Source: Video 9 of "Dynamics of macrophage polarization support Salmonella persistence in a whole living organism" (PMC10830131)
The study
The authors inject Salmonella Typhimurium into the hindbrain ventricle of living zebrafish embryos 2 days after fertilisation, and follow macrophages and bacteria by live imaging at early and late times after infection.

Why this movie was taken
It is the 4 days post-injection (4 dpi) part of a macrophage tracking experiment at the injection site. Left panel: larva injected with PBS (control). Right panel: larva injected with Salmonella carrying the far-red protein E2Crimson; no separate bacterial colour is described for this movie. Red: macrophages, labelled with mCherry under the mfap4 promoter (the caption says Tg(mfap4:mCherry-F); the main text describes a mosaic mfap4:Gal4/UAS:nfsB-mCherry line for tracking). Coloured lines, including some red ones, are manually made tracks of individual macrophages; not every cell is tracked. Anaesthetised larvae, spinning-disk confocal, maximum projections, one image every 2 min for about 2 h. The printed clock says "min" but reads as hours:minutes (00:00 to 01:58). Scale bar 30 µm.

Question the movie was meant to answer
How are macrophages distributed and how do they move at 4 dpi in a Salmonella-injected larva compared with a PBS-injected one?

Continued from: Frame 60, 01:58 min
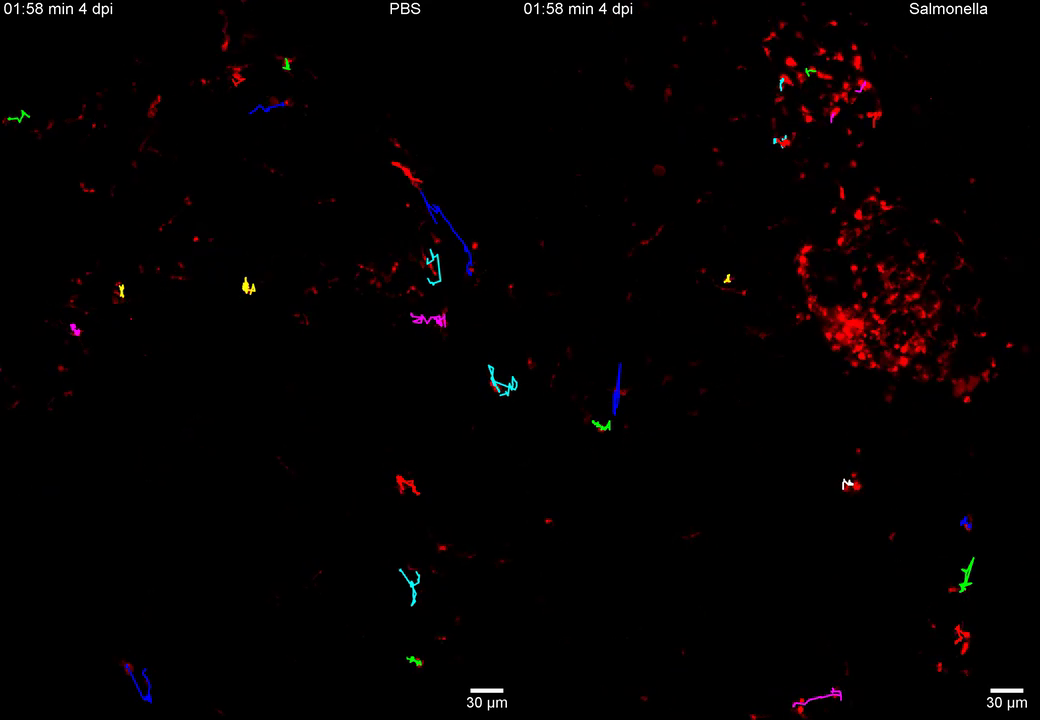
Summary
Macrophages survey tissue by probing with processes and, at intervals, polarising and crawling; microbial or damage signals can gather and hold them. In the PBS larva they stay dispersed from 00:00 to 01:58. Several alternate pauses with bursts of about 15-35 µm, and one withdraws a forked process by 00:56 and extends another by 01:20. Two form rings about 10-13 µm wide (01:00-01:04 and 01:18-01:20), probably engulfing something.

In the Salmonella larva, macrophages are already massed in two groups at 00:00 and remain so at 01:58. The larger group remodels internally: its dense edge looks compact at 00:48, loosens into separate bodies by 01:04, and a curved rim beside a sparse region becomes plainer by 01:36. The dense edge loses about half its bright area, most of it by 00:48; cells may spread, leave or move deeper, but focal drift and bleaching also contribute. An outer clump repeatedly gathers and loosens after 01:12. Infected macrophages still crawl, including a flank cell that covers about 55 µm by 00:12 and one outside the clusters that follows its own processes for roughly 40 µm between 01:20 and 01:52. Adhesion, a local signal or balanced turnover could maintain the aggregate; how it formed, and where the bacteria are, was not seen.

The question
Partly answered. Distribution is clear in these two animals: macrophages are scattered in the PBS larva but concentrated in two lasting clusters, with some outside, in the Salmonella larva. The study's three-dimensional view at 4 dpi shows bacteria within such a macrophage cluster, which supports, without proving, retention around persistent bacteria here.

Movement is less clear. Tracked cells in the smaller cluster span only about 10-15 µm in two hours. Across clearly visible tracks, the median span is about 21 µm in the PBS larva and 16 µm in the Salmonella larva, and two of the longest infected spans are inflated by points where no cell lies. By contrast, in the study's 1-hour movie infected macrophages commonly travel 60-200 µm. This fits low roaming at 4 dpi, especially within clusters. However, many PBS cells also stay put, the dense core is almost untracked, tissue drift adds several micrometres, and there is one larva per condition. A general slowing by infection, or bacterial retention of macrophages, is not shown.

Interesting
1. Macrophages of the larger cluster form a curved rim beside a sparse region, clearest at 01:36 and 01:58. They may line a ventricular wall or wall off a lesion. The arrangement is fairly certain, its cause is not. Imaging E2Crimson bacteria, a ventricle-lining marker and dead cells in three dimensions would help.

2. Two PBS macrophages end their moves as rings around dark round spaces. In other zebrafish larvae, microglia engulf dying neurons in phagosomes at the tips of long extensions (PMC9674339), so developmental clearance may drive some control movement. Confidence is moderate for the rings, low for the cargo. A dying-neuron reporter and a membrane label would test it.

3. One PBS macrophage doubles back, then advances along a nearly parallel line (00:18 to 01:36), and an infected cell outside the clusters also retraces about 20 µm by 01:36. Vessels or tissue boundaries may guide them. Confidence is moderate for the PBS path, lower for the infected one, whose later jump is probably a tracking slip. Labelled vessels and single-cell photoconversion would test guidance and identity.

